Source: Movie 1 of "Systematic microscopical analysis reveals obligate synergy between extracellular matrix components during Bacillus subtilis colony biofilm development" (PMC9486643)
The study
The authors use systematic time-lapse microscopy to follow colony biofilms of B. subtilis on agar from the deposition of the founding cells onwards, and compare the parental strain with mutants lacking extracellular matrix components.

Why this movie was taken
It covers the earliest phase, for the parental strain NCIB 3610 (wild type, complete matrix). A 1 µl drop of liquid culture was dried onto MSgg agar at 30 °C; drying leaves a 'coffee ring', a rim of high-density cells around the inoculated zone. About 20% of the founding cells constitutively express GFP and 80% are non-fluorescent, to give contrast in dense biomass, so the grey signal shows only the GFP-positive cells. Single panel, confocal, 10x objective, probably a projection of a z-stack. One image every 10 min; the printed clock runs from 0h:30m to 10h:20m. Scale bar 100 µm.

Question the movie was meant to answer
How do the founding cells behave over the first 10 h on the agar, inside the inoculated zone, at its rim and outside it?

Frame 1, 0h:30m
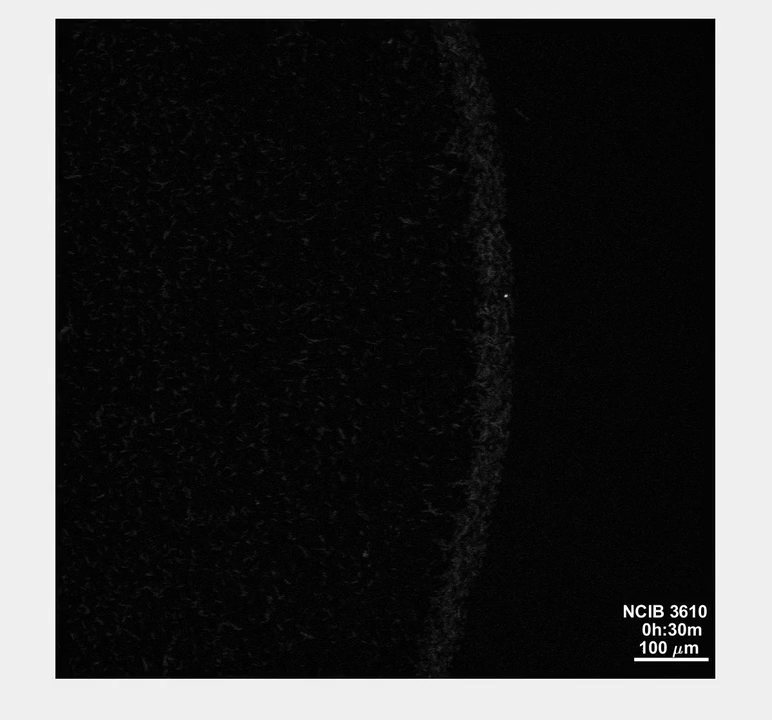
The founding cells of this *B. subtilis* colony have just been stranded on the agar and have yet to build anything. Evaporation of the drop carried many of them outward and left them at its edge, so GFP-positive cells crowd into a rim roughly 50 µm wide, while those inside lie scattered with bare-looking gaps. Since about four in five founders carry no GFP, true density is several times higher and some gaps are occupied. Many interior cells appear as short dashes, and a few as threads tens of micrometres long, so some probably arrived as chains of undivided siblings. Beyond the rim the agar is almost empty, apart from a faint streak close to the edge.

In other work, this species switches between separate, flagellated swimmers and non-motile chains that secrete exopolysaccharide, TasA fibres and the BslA surface coat, and MSgg medium favours the matrix-making state. NCIB 3610 can do all of this and also makes surfactin, which eases movement over surfaces. The weak GFP signal fits sparse, thin biomass, but one frame cannot show whether cells are growing or moving. The movie will test whether founders at low density, in the crowded rim and on open agar behave differently, through growth, chaining or motility.

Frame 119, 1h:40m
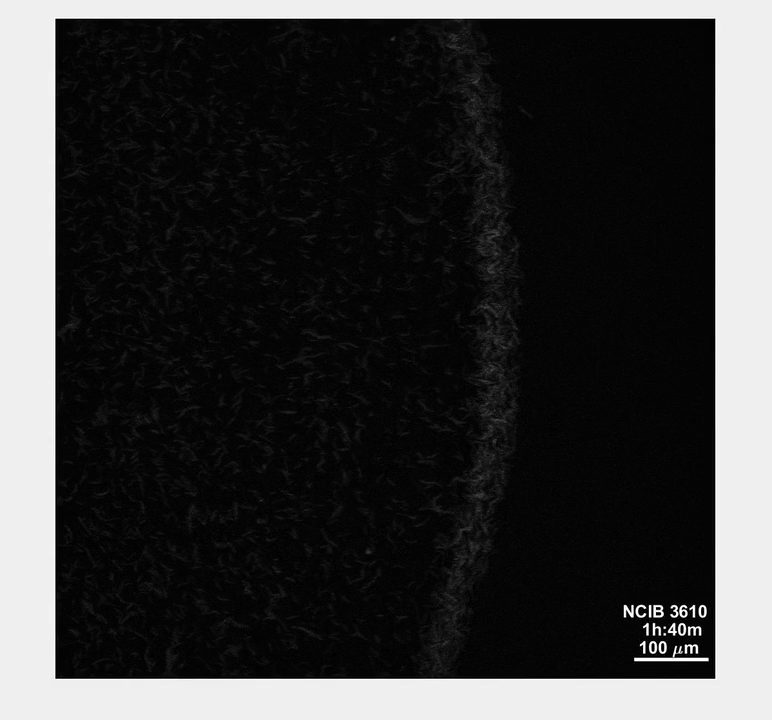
The founders have started growing where they landed, and there is little sign of swimming. Across the interior, individual cells and short chains can be matched through the interval, keeping the same neighbours while short dashes lengthen into longer, often curved threads. This suggests cells elongate and divide while daughters stay joined end to end, although 10x cannot resolve the septa. Lengthening is gradual with no obvious long lag, so the founders probably adapted quickly to MSgg.

In the rim, GFP signal rises and the fine speckle coarsens into wavy, folded strands. A chain growing along its whole length but hemmed in by neighbours is compressed, so buckling is the likely cause. After allowing for slight drift of the field, the outer edge has advanced only about 7 µm, which fits pushing by growth rather than migration. Part of the brightening could be GFP accumulating per cell, but the lengthening itself shows growth. Matrix is unlabelled, so its contribution is unknown. On the agar beyond, the lone streak near the edge stays in place and does not lengthen as the interior threads do, so it is probably debris or a cell that is not growing.

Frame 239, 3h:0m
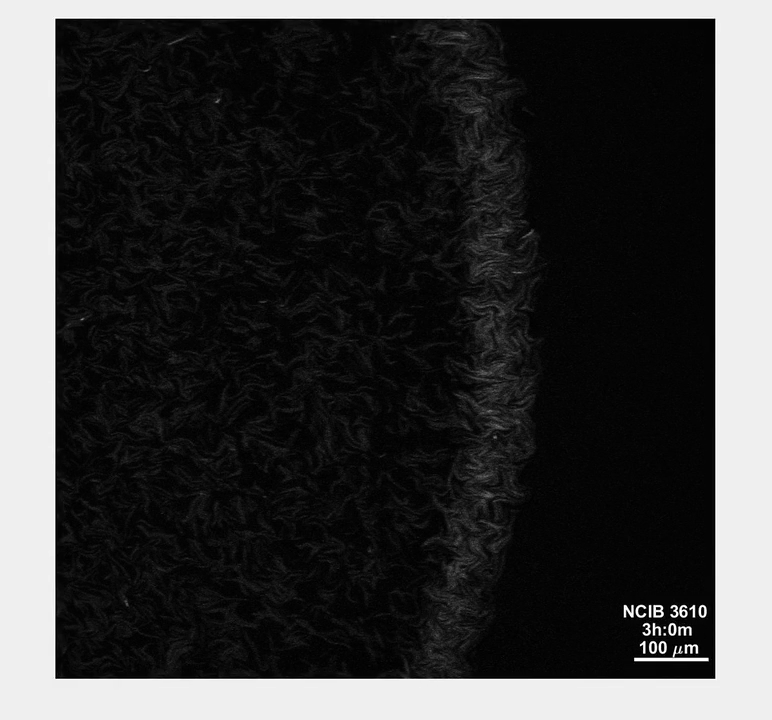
Growth of joined chains is still what builds this colony, and it is now filling the surface. In the interior, threads that stay traceable among the same neighbours have lengthened, many to several tens of micrometres, and bend into curves and loose parallel bundles. These are probably sister strands that folded back or slid alongside one another. The remaining dark gaps are shrinking, though non-fluorescent cells may occupy some.

The crowded rim has widened to roughly 80-100 µm at mid-arc, spreading outward by about 20 µm and somewhat inward too. Its strands now form broad folds, and loops bulge from the outer edge. This supports growth pressure and buckling: confined chains have only free agar, the interior or the space above to expand into. Nothing is seen swimming out, although 10-min sampling would miss brief excursions.

A few short, much brighter segments have appeared. They may be chains lifted over neighbours or cells with unusually high GFP; this view cannot separate these.

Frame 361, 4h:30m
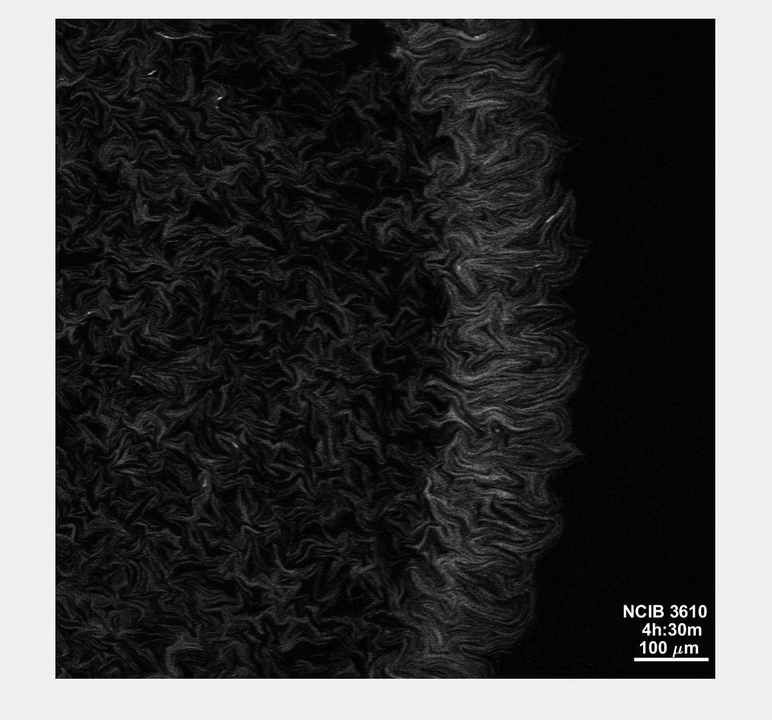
The rim chains are now pushing the colony outward as a connected sheet, by growth rather than by cells leaving. At mid-arc the outer edge advanced about 50-55 µm, compared with about 20 µm over the previous interval, and its speed kept rising, from about 0.4 to about 0.75 µm/min, as expected when the mass of growing chain behind it increases. The inner margin moved roughly 25-30 µm inward. An unusually bright chain segment near the edge was carried outward with its neighbours, whereas a small speck deeper in the rim hardly moved. Such a gradient is expected when elongation throughout the rim adds up toward the free edge.

Rim strands now run in long parallel bundles, many across the rim, that double back in rounded loops and pointed folds at the front. Chains probably remain joined and buckle toward free agar; surfactin or osmotic spreading by matrix could help, but neither is labelled.

Interior chains also lengthened and folded among the same neighbours, leaving dark gaps, notably just inside the rim. The front overran the streak that had lain outside it, which never lengthened, and no other cells are seen on the open agar.

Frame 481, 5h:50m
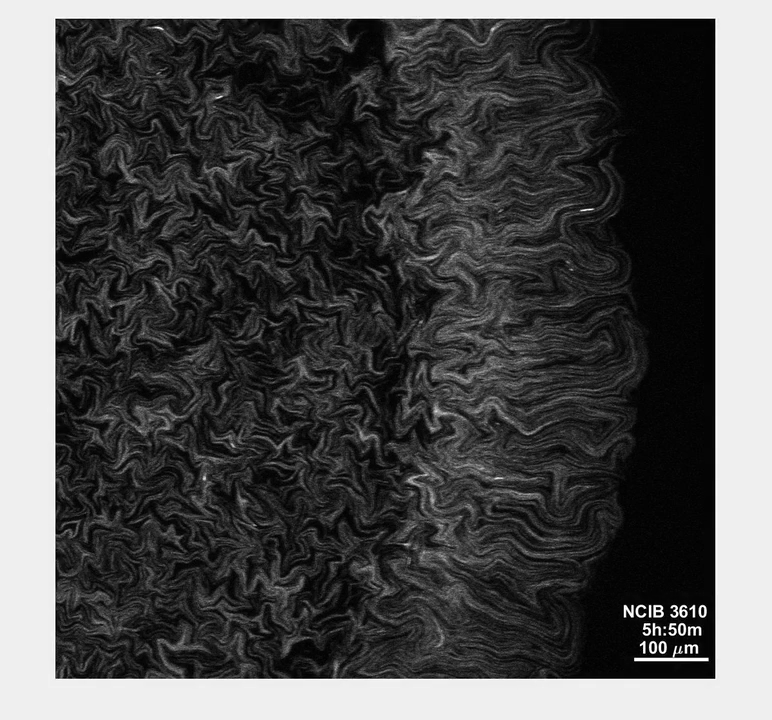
The colony's rim is still expanding through the lengthening of joined chains, and expansion is speeding up. The mid-arc front advanced about 80 µm in 80 min, faster in the second half, while the inner margin moved roughly 30 µm inward, widening the rim to about 280 µm. A speck near mid-rim barely moved radially, while bright segments closer to the front were carried out about 40-50 µm. The rim therefore stretches both ways from a nearly stationary middle, which lies where the drop's edge first stranded the cells, as distributed growth predicts and migration does not.

Chain folding depends on resistance. Toward open agar, strands extend into long radial bundles; pointed tips curl over, and loops now line parts of the edge. At the inner boundary, where rim chains meet interior ones, strands crumple into tight zigzags, probably under compression. Dark stripes between bundles are probably non-fluorescent chains.

Interior chains thicken into kinked, angular bundles, narrowing the gap inside the rim. A few thin strands reach slightly ahead of the front but stay attached to it, and no separate cells are seen outside.

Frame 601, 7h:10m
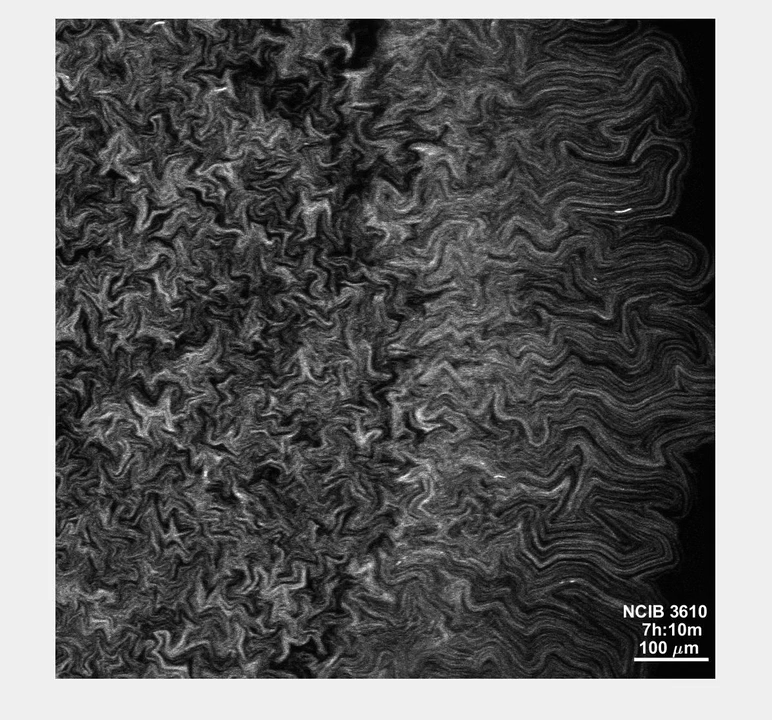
The colony keeps growing outward while its crowded parts probably begin to thicken. At mid-arc the front advanced about 85-90 µm in the first hour, faster than before, then left the field; to either side it moved 85-100 µm over the interval. A bright chain segment was carried out about 50 µm while the front ahead of it moved about 85 µm, and a segment deeper in the rim stayed put, so elongation still adds up toward the edge.

The front is now lobed: strands run along each lobe and turn back at its tip, suggesting bundles of connected chains buckle outward together. No separate cells appear on the agar still in view.

The inner margin has nearly stalled, moving only 10-20 µm, as interior chains fill the gap and resist. With little lateral room, inner-rim and interior folds tighten and brighten, and individual strands blur together, while those near the front stay distinct. Chains are probably stacking into layers, although GFP accumulation could contribute and this view shows no height.

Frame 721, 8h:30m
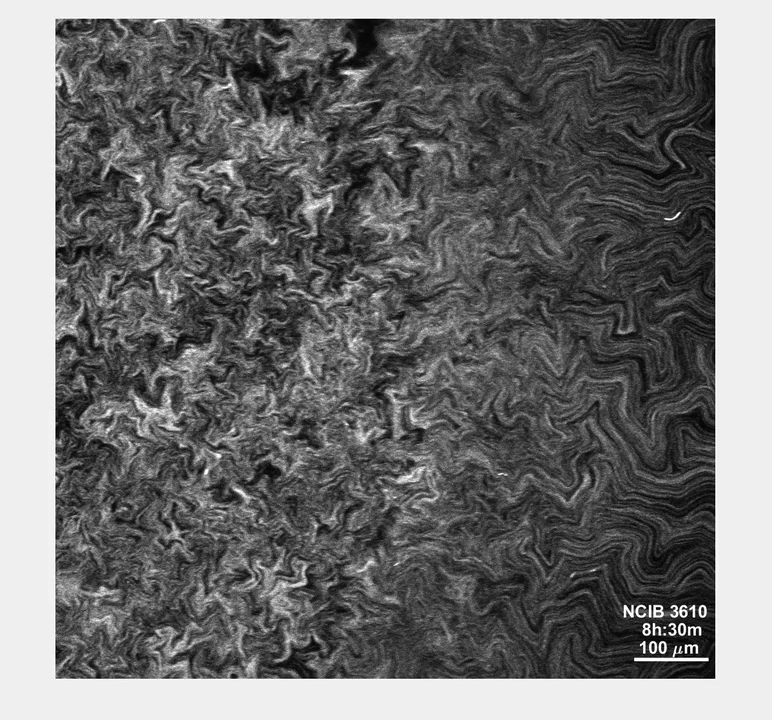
The outer rim chains still stretch toward open agar while the confined centre has almost stopped spreading and probably grows upward instead. The front has now left the field along its visible length, so its speed can no longer be read. Within the sheet, a bright segment near the edge was carried out about 65 µm, against about 50 µm in the previous interval, while one at mid-rim barely moved. The immobile part of the rim has widened: strands about 100 µm outside its stationary middle moved only about 15 µm, where strands at that place had moved about 45 µm in the previous interval. Stretching is therefore shifting outward with the younger part of the sheet.

Growth is also crumpling the outer rim itself: bundles that ran fairly straight along the radius have folded into steep zigzags, and the bright segment has bent. They probably elongate faster than the sheet ahead can move away. The notches between lobes closed as neighbouring bundles expanded into them.

Interior folds keep their positions but brighten and blur, now outshining much of the rim's middle. This is compatible with stacking where chains lack an outlet, although GFP per cell could also rise. The brightening is slowing, by about 40% here against 85% in the previous interval, and the mid-rim hardly brightened at all, so growth there may be slowing too, or deeper layers may add little signal. A few dark gaps persist, perhaps holding non-fluorescent clones.

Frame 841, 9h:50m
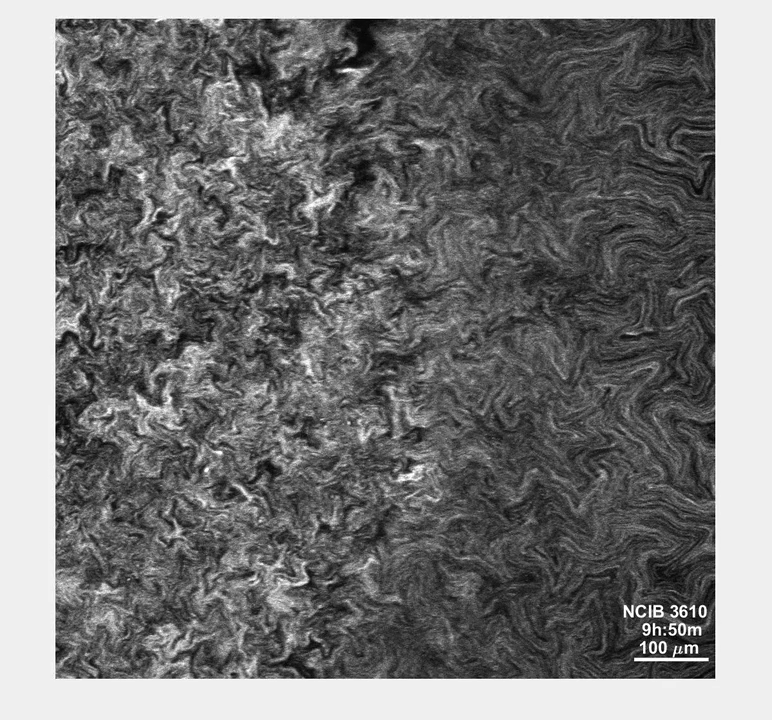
The outer rim is now filling up as the centre did earlier, while its outermost part keeps stretching toward open agar. The bright chain segment near the edge was carried about 50 µm in 50 min, somewhat faster than before, then left the field still embedded among its neighbours. A sharp fold about 50-60 µm behind it moved only some 10-20 µm and was squeezed narrower. Elongation between them therefore still adds up outward.

Zigzags in the outer rim tighten, and separate strands blur, first near mid-rim and then farther out. GFP signal rises by about 30% in the outer rim, but it stays flat at mid-rim and has nearly levelled off in the interior. Chains may be stacking, with deeper layers adding little signal, or growth in the older parts may be slowing as cells compete for nutrients; height remains unmeasured. One bright segment at mid-rim faded to the level of its neighbours within about 40 min, probably too fast for dilution by growth alone, and another farther out dimmed more slowly. Burial, tilting or lysis could explain them.

Interior patches barely move. Their coarse mottling, against the rim's finer grain, probably reflects founder density: sparse founders grow into larger clones, crowded ones into finely interleaved chains. In other work, lowering founder density likewise increased the segregation of strains in B. subtilis colony biofilms (PMC9122948).

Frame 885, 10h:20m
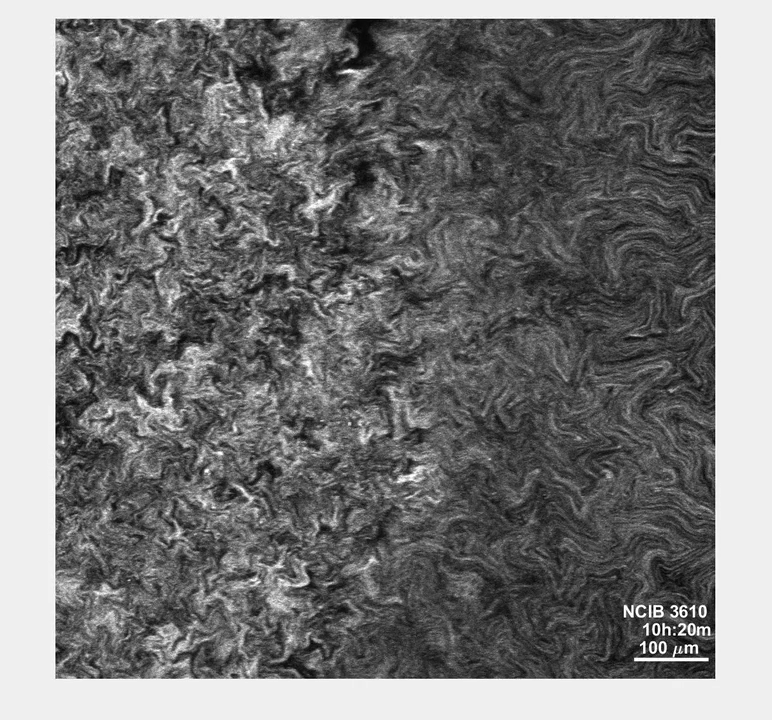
The colony stays on the same course over this last half hour. Elongating chains still carry the visible outer rim toward open agar, while the mid-rim and interior are locked in place. Outer folds moved roughly 10-20 µm and a dark notch between bundles was carried to the edge of the view, yet a V-shaped fold at mid-rim and the interior patches and gaps barely shifted. Pressure from growth there may be relieved by stacking, although height remains unseen. Interior and mid-rim brightness hardly changed, so this interval adds no evidence for thickening and would equally fit slower growth there.

Over the ten hours, sparse interior founders grew into coarse, folded clones, and the crowded rim supplied the expanding sheet. No cells were seen moving out ahead while agar was in view. The movie therefore supports growth and buckling of joined chains over swimming, but cannot show what unlabelled matrix contributes; the mutants can test that.

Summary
*B. subtilis* founders build this colony by elongating and dividing while, apparently, daughters stay joined in chains, so growth itself moves biomass. At 0h:30m, drying has left scattered cells inside a crowded rim about 50 µm wide. By 1h:40m, interior dashes have lengthened into threads among the same neighbours, and rim strands have begun to buckle. By 3h:0m, the rim is 80-100 µm wide and folding. It then spreads both ways from a nearly stationary middle at the original rim, reaching about 280 µm by 5h:50m, with looped bundles at the free edge and tight zigzags against the interior. The front accelerates until it leaves the field, at mid-arc after about 7 h. From 7h:10m, the inner margin has stalled, interior folds brighten and blur, and chains may stack. By 8h:30m, outer bundles also crumple and the immobile part of the rim has widened. Interior brightening slows and has nearly stopped by 9h:50m. At 10h:20m, the interior and mid-rim are nearly fixed while the visible outer rim still moves outward. Matrix is unlabelled, so its part is unknown.

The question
The movie answers the question partly. Inside, sparse founders stay put, grow into chains and fold into coarse patches that fill most gaps; 0h:30m, 3h:0m and 5h:50m show this clearly. At the rim, crowded chains buckle and push outward as a connected sheet, clearest at 3h:0m and 5h:50m. Outside, no cells are seen leaving ahead of the front; the faint streak beyond the edge at 0h:30m never lengthened and was overrun by about 4 h. This favours growth over swimming, but 10-min sampling could miss brief motility, and non-fluorescent cells are invisible. In other work at 38 °C, motile cells of this strain swam in fluid beneath the young biofilm (PMC9759580), which this view could miss. After about 7h:50m the front is out of view. Stacking remains unproven without height data: signal rose in the interior but stayed flat at mid-rim. This strain alone cannot reveal the role of matrix. In a companion movie of the same phase, a *sipW* mutant, which lacks the peptidase that processes TasA (PMC10269814), also grows in place, buckles and spreads as a sheet, so these early steps do not seem to need processed TasA.

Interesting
First, the front sped up as the rim widened, from about 0.1 µm/min in the first hour to 0.4 at 3h:0m and 1.2-1.5 after 5h:50m. In a separate recording of this strain from 10h:30m, it advances at nearly 4 µm/min. Much of the rim contributes at first, since it stretches from its middle outward; after about 7 h its inner part stops moving and the stretching zone lies farther out. I am confident of the acceleration and less so of the cause. Mapping strand velocity and local stretching to the edge would test it, as would ablating the inner rim.

Second, coarse interior patches meet a finer-grained rim at 10h:20m, suggesting that founder density sets clone size and mixing, as it does for mixed strains in other work (PMC9122948). The contrast is clear, but different folding could contribute. Varying inoculum density and labelling all founders in several colours would separate these.

Third, a few chain segments shine far more brightly than their neighbours. Near the end one faded within about 40 min and another over an hour or more. They could be chains lifted and then buried, or abnormal or dying cells. I am unsure. High-magnification z-stacks every minute, with a membrane dye and a dead-cell stain, would help.

